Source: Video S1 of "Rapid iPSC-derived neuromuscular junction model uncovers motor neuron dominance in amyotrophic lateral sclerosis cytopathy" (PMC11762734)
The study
The authors grow skeletal muscle cells and motor neurons separately from human induced pluripotent stem cells (iPSCs), freeze them as stocks, then thaw and coculture them as a model of the human neuromuscular junction, for use in studying amyotrophic lateral sclerosis.

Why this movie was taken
It is part of the basic description of the coculture. Thawed myoblasts were matured for 5 days into a layer of myotubes; thawed motor neuron spheres, broken into small clumps, were then seeded on top and cultured for 4 more days (day 9 in total). The cell line is not stated for this movie; it is probably the gene-corrected healthy control line (SOD1 G85G). No stimulation or inhibitor is mentioned for it. Single panel, transmitted light, no fluorescent markers; no cell types are labelled in the frames. The red scale bar at lower right is hard to read, probably 100 µm. No clock is printed; frame interval and playback speed are not stated.

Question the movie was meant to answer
Does anything in the unstimulated coculture move or change over time, and if so where and in what pattern?

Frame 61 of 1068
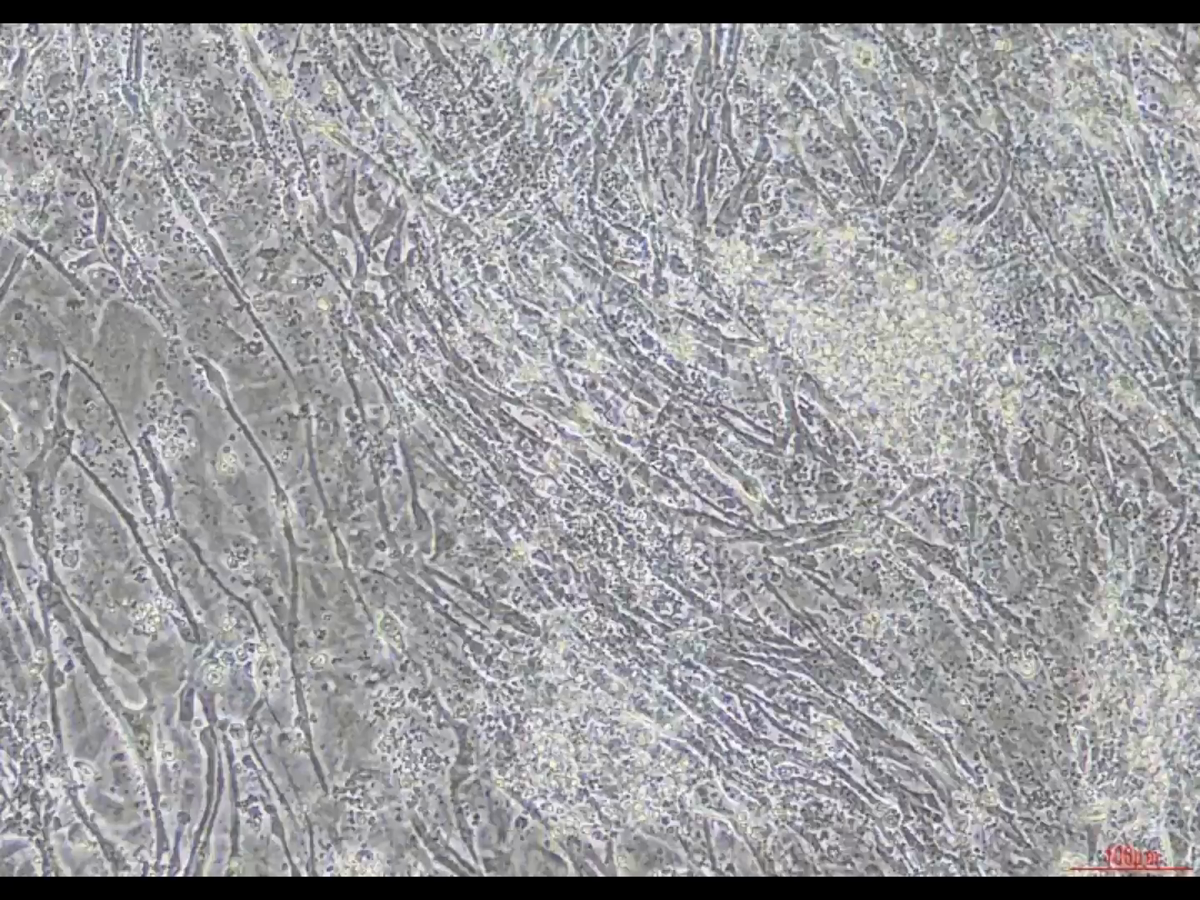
This culture rebuilds the human motor unit from two iPSC-derived parts: myotubes, the multinucleate fibres made by myoblast fusion, and motor neurons seeded over them four days earlier. At a working junction, a motor neuron spike releases acetylcholine, which opens nicotinic receptors and depolarises the myotube. Voltage sensors in its membrane then trigger calcium release from the sarcoplasmic reticulum, and actin-myosin sarcomeres shorten. Because the fibres adhere to the dish and to one another, a contraction should appear as a brief tug along their length that drags neighbours with it. The movie asks whether this happens without stimulation. Movement alone would not prove neural drive, since cultured myotubes can also twitch by themselves.

The muscle layer looks well differentiated: long, slender myotubes lie roughly parallel in a dense diagonal band through the centre, an arrangement that would let their forces add up. On the sparser side, fibres run singly over flat cells, probably unfused ones. The bright, granular mounds beside and below the band are probably motor neuron clumps, and the small round bodies scattered between fibres could be dispersed neurons or dead-cell debris. Neurites and synapses cannot be identified at this contrast, and one frame cannot show whether any fibre is contracting.

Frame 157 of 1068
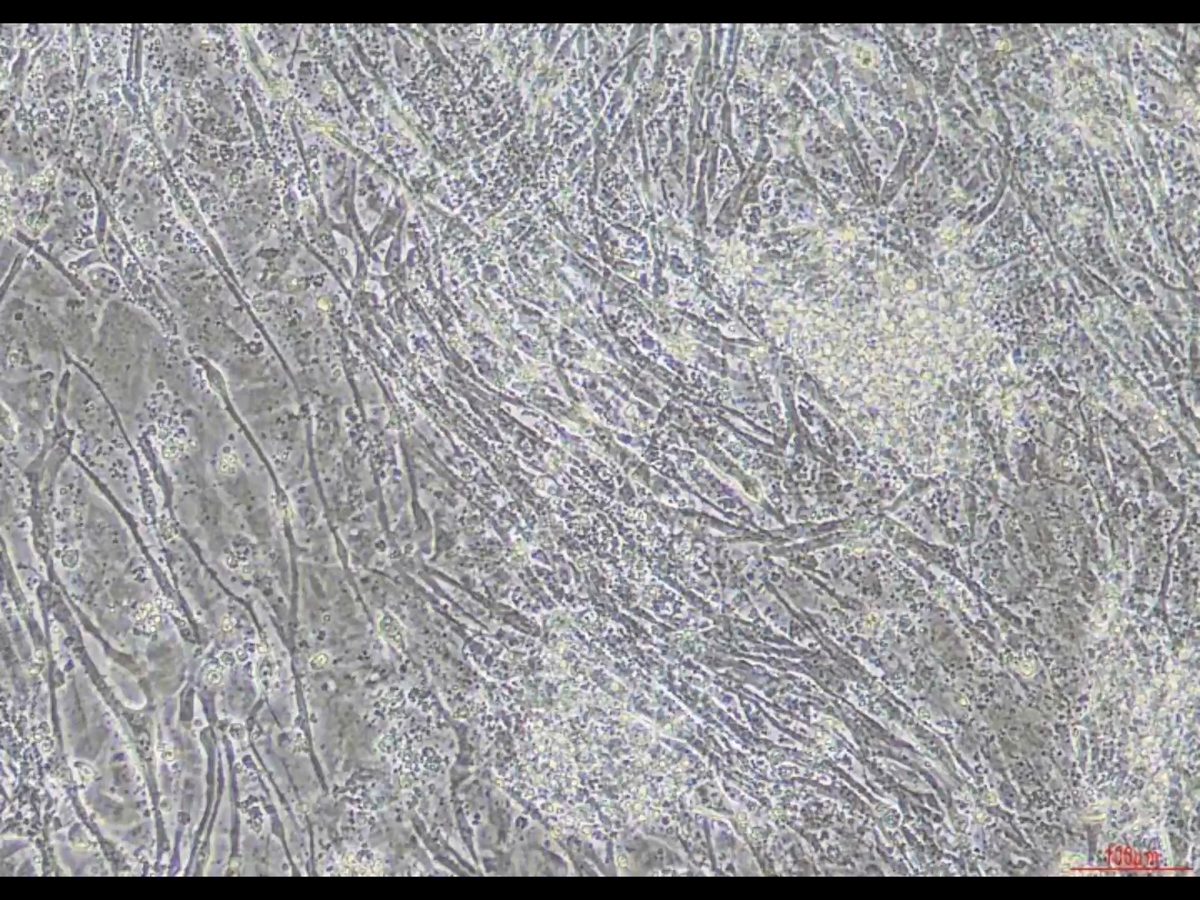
The myotubes appear mechanically quiet over this interval. Fibres in the central band and the single fibres on the sparser side keep the same course, ends and crossings, and the probable motor neuron clumps beside them hold their outlines. No fibre is caught shortened, and none drags its neighbours. The slight changes in fine texture within the band are no larger than the flicker between neighbouring moments, so they do not count as contraction.

This fits resting muscle, with sarcoplasmic calcium low and the troponin-tropomyosin switch keeping most myosin off actin, but it does not show that the fibres are uncoupled or non-functional. A single twitch in cultured myotubes typically lasts well under a second, then the fibre springs back to its original position. Brief twitches could therefore fall between the moments compared here. What the interval does argue against is a sustained contracture, detachment of fibres, or slow remodelling of the layer.

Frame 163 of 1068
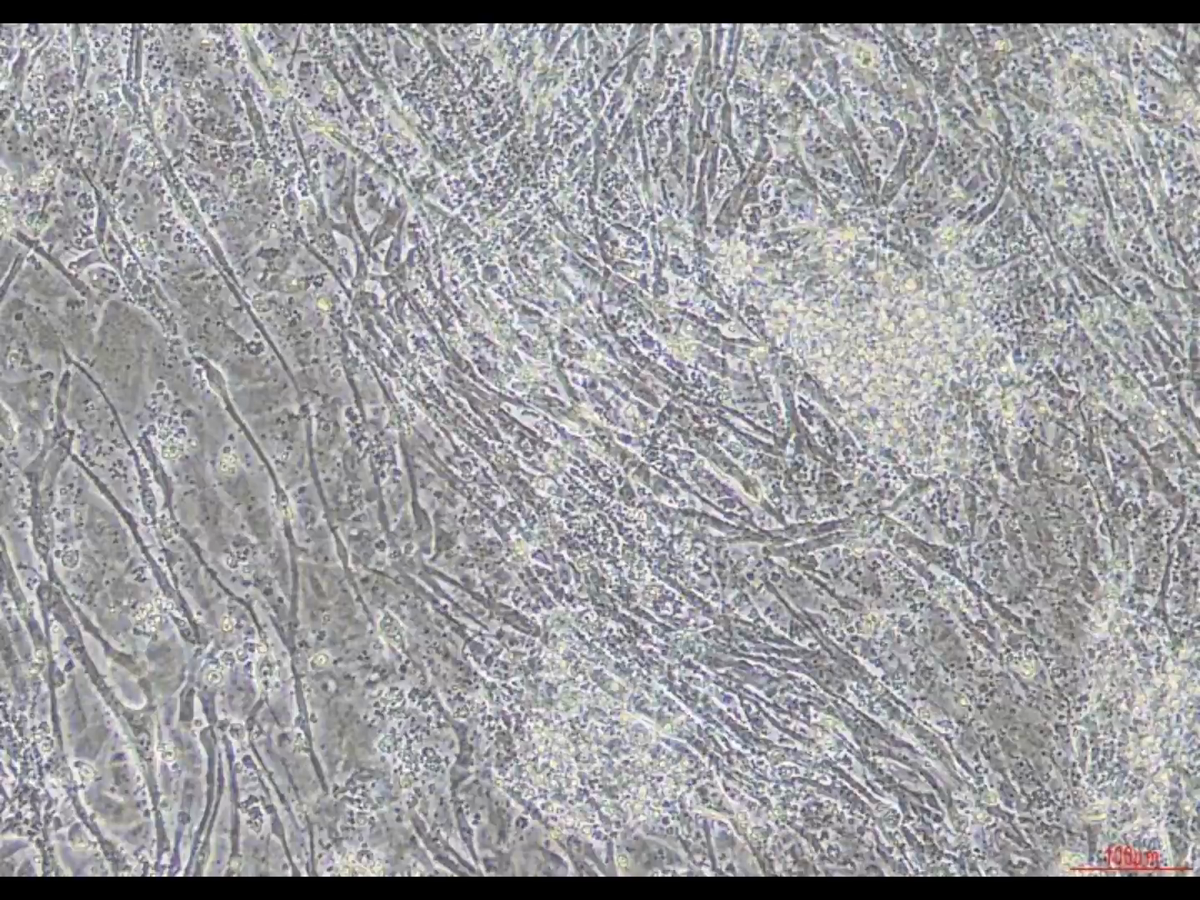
The myotubes show no clear contraction over these few frames. In the dense central band, where fine texture changes most, fibre ends, crossings and the rounded cells lodged between fibres hold their places, and the single fibres on the sparser side do not move either. A shortening fibre should pull its attached neighbours along its axis in one direction. Instead, the band's fine detail only becomes slightly crisper without a consistent shift, which video compression or focus could produce. A very small twitch there cannot be excluded.

These frames are closely spaced, so a large twitch peaking among them would probably have shown. The window is short, though: if the movie plays near real time, it covers only a fraction of a second, while spontaneously active cultured myotubes can rest for seconds between twitches. The quiet therefore says little about whether the fibres are excitable or innervated.

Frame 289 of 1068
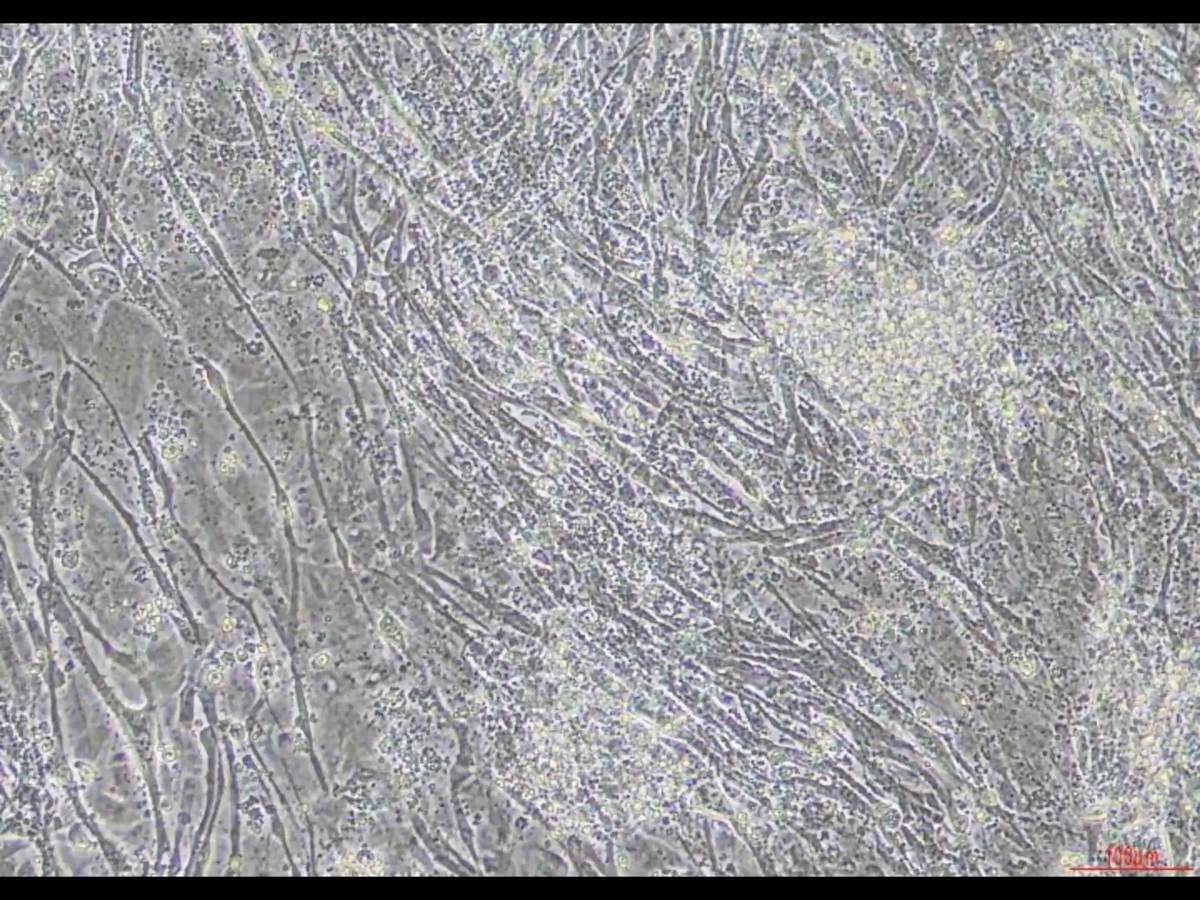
The myotubes now contract for the first time. Near frame 181, a long strand in the middle of the band, running from its far end toward the crossing fibres below the large probable motor neuron clump, shortens: both ends are drawn toward its middle by about 3.6 µm. That is roughly 2% over the tracked length, fitting modest sarcomere shortening against adhesions. About 12 frames later, fibres on the outer side of the packed bundle beyond the lower clump move by a similar amount, mainly toward the strand. The clumps and the sparser-side fibres stay still, so the dish did not move.

The strand holds its shortening for about 20 frames and is mostly back by frame 215; the outer fibres relax more slowly, reaching half-way near frame 233. At near real-time playback that is a contraction of about a second, perhaps several twitches fused rather than one. The lag, about 0.4 s, is far too long for one action potential crossing this distance (150-200 cm/s in cultured rat myotubes, PMC5095645). The outer fibres were therefore probably triggered separately, or by the stretch. Motor axons or the muscle itself could have started it.

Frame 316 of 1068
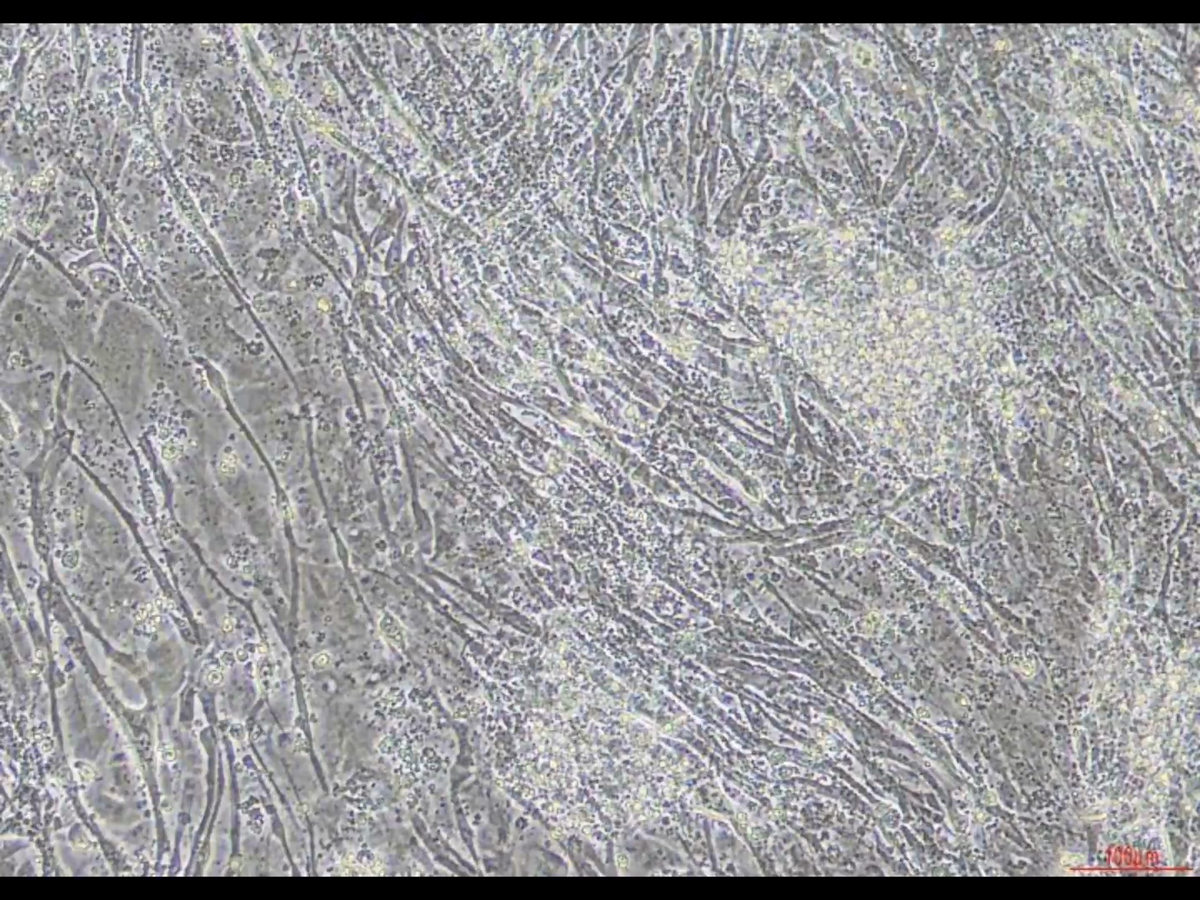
The myotubes stay at rest length over this short interval, with no contraction I can resolve. In the central band, the crossing fibres below the large probable motor neuron clump keep their angles and junctions, and the rounded cells lodged between neighbouring fibres are not carried along the fibre axis. The mid-band strand and the outer fibres beyond the lower clump that contracted earlier are quiet, and the single fibres on the sparser side also hold still.

The earlier contraction was therefore an episode and not the start of a rapid train. The fibres have had several seconds to recover, if the movie plays near real time, so their rest more likely reflects the lack of a new trigger than spent muscle. The motor neurons may be silent, or firing without bringing these fibres to threshold, but stillness cannot tell these apart.

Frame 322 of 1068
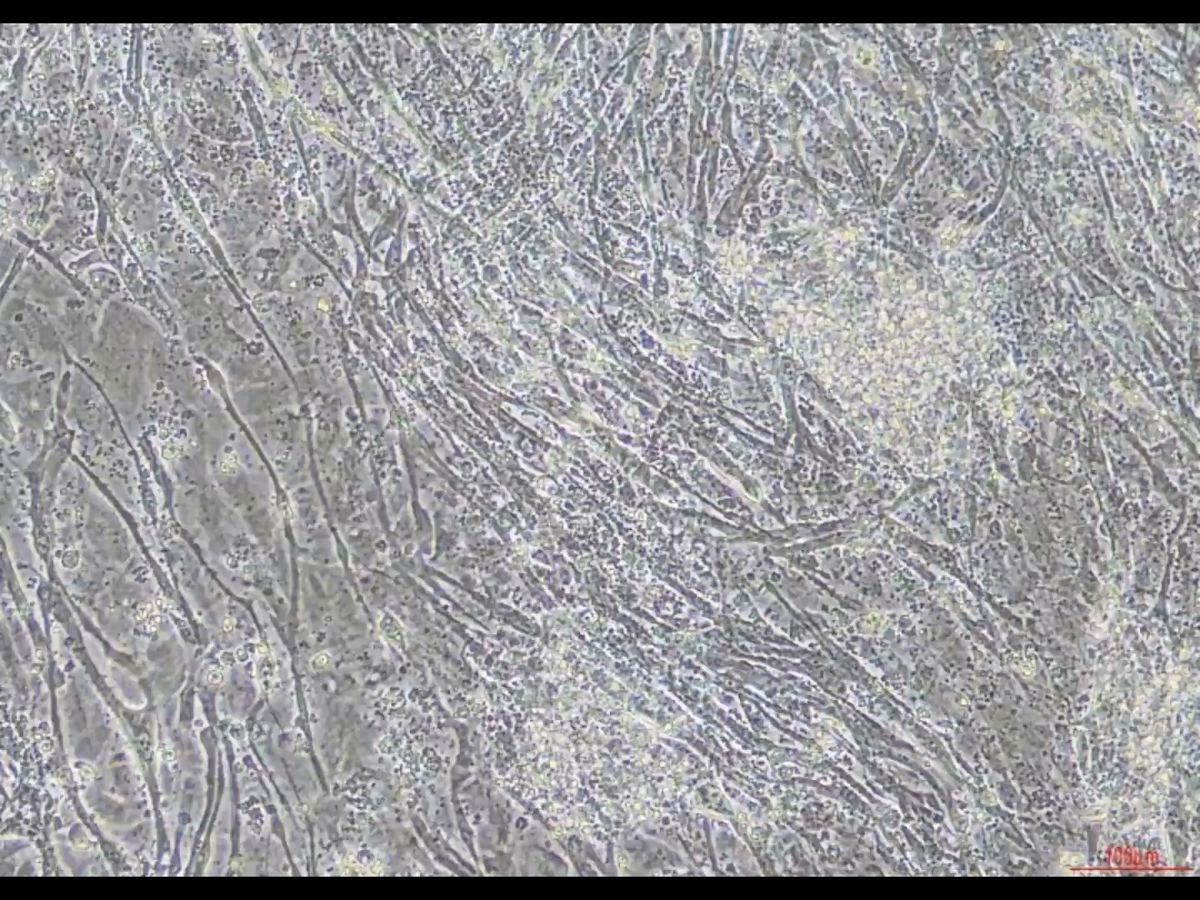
The myotubes show no contraction I can resolve. In the central band, the crossing fibres below the large probable motor neuron clump keep their angles. The spindle-shaped gap between two fibres keeps its length, and the rounded cells lodged alongside hold their spacing, so no fibre is shortening enough to pull on its neighbours. The band's fine detail again looks sharper, but without a consistent shift along the fibres. The change also extends into the adjoining granular mound, which has no obvious fibres of its own, so video compression explains it better than sarcomere shortening.

This adds only a few frames to the quiet stretch after the first contraction, whose several-micrometre pull would be easy to see by comparison. The rest does not tell us whether the motor neurons have fallen silent or the muscle is simply between spontaneous discharges.

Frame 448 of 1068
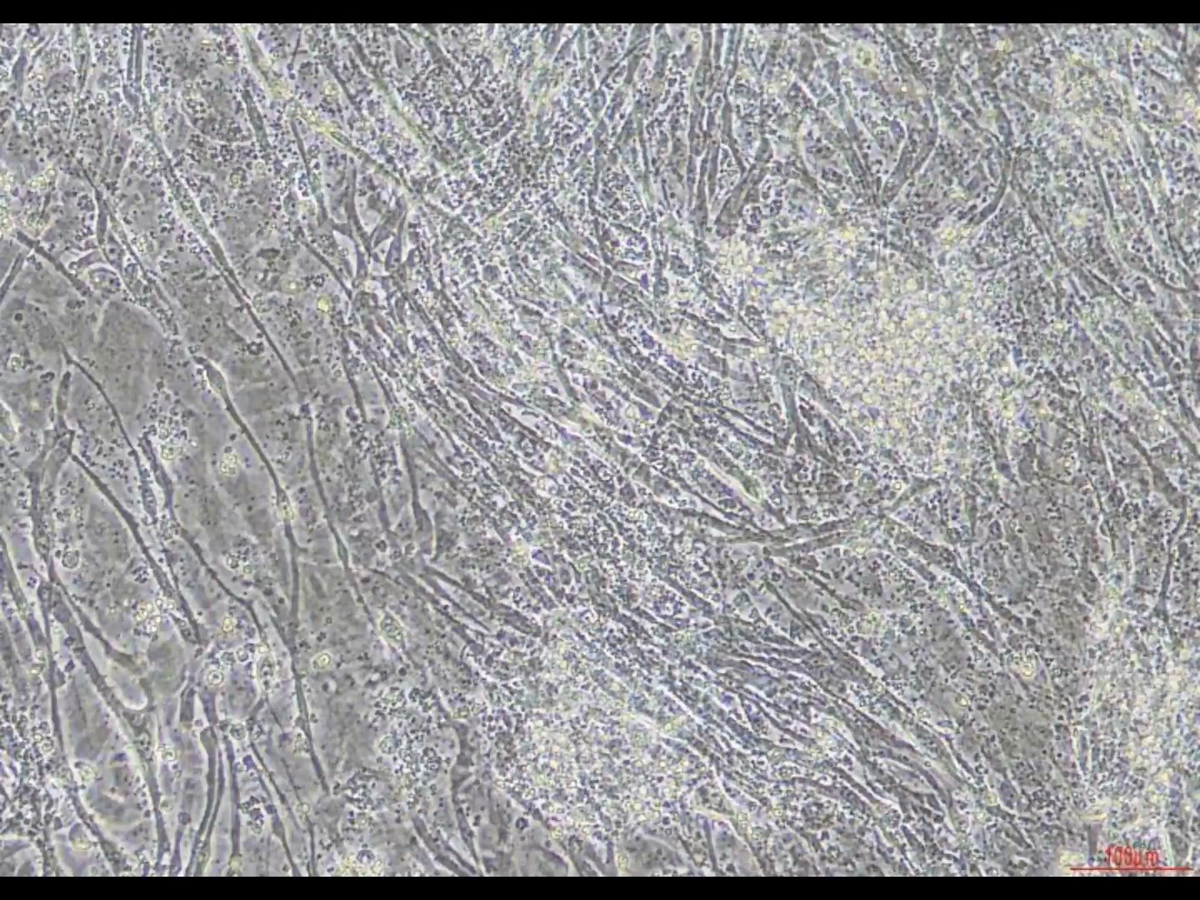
A second contraction appears, in a different part of the muscle layer. Near frame 379, a narrow strand of myotubes passing along the margin of the lower probable motor neuron clump shortens: its two ends are drawn toward each other by about 2-3 µm, with the point of convergence beside the clump. The shortening is already near its peak in the first picture that shows it, is about half gone by frame 391 and nearly over by 397. The mid-band strand and outer bundle fibres that contracted earlier, and the sparser-side fibres, stay still.

At near real-time playback, this contraction lasts roughly half a second, shorter than the first and closer to a single twitch. Two strands acting at different times suggest that these myotubes are excited independently, as separate motor units would be, although spontaneously firing myotubes that are not electrically coupled would look the same. Lying beside a clump makes nerve input easy to imagine but does not show it.

No cell on the sparser side crawls and the clump margins do not spread, so the movie probably covers seconds to minutes, too short for neurite growth.

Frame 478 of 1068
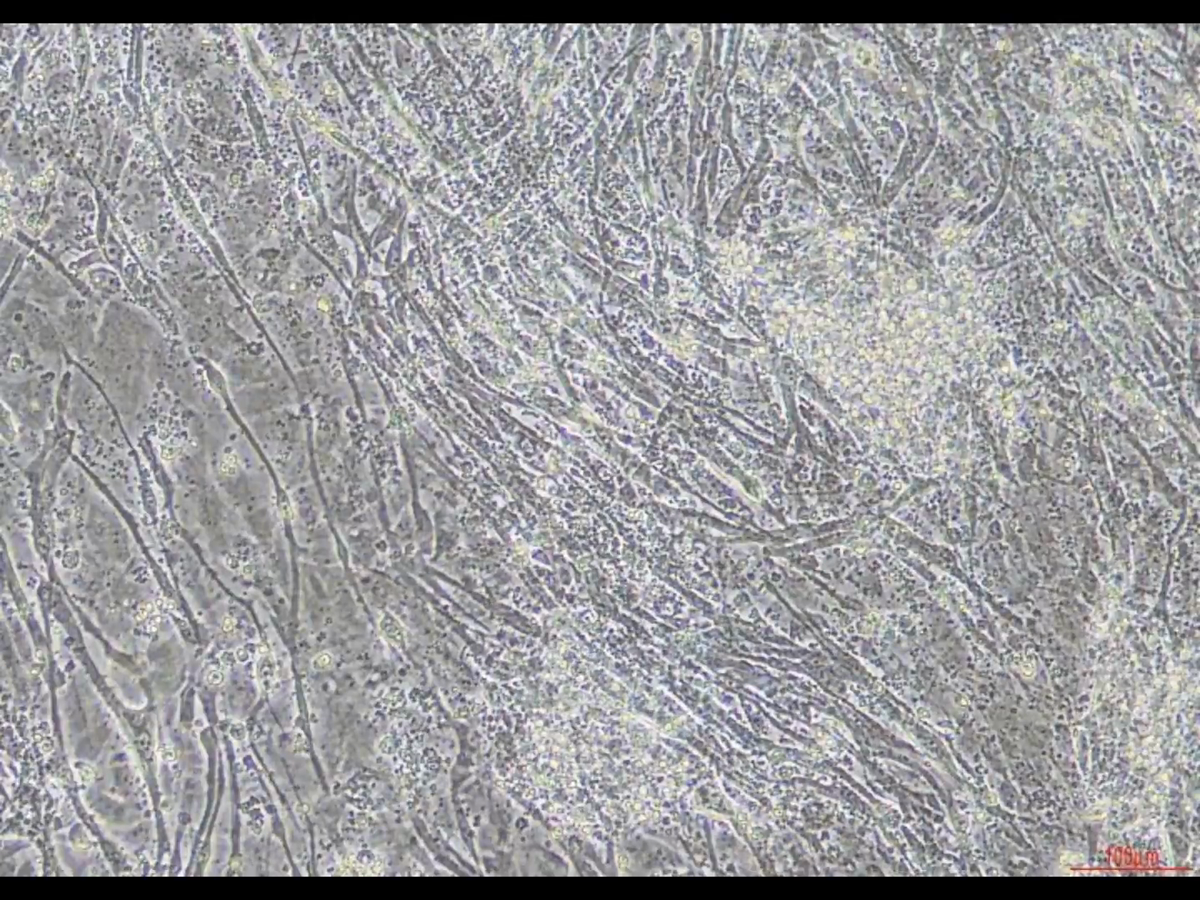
The myotubes stay at rest length through this interval, with no contraction I can resolve. Fine texture changes most where the central band meets the upper edge of the large probable motor neuron clump. There, the fibres converging on the clump keep their V-shaped crossings, and the fibres and spindle-shaped gap below it hold their lengths. The small differences do not run along any fibre axis or build up and relax as a twitch would.

These fibres are probably among the easiest for motor axons to reach, so their stillness means that being near a clump does not by itself produce continuous visible activity. The neurons may be silent, their axons may not have formed effective synapses, or transmission may be too weak to bring the muscle to threshold. Stillness cannot separate these, and a rest between sparse contractions would look the same.

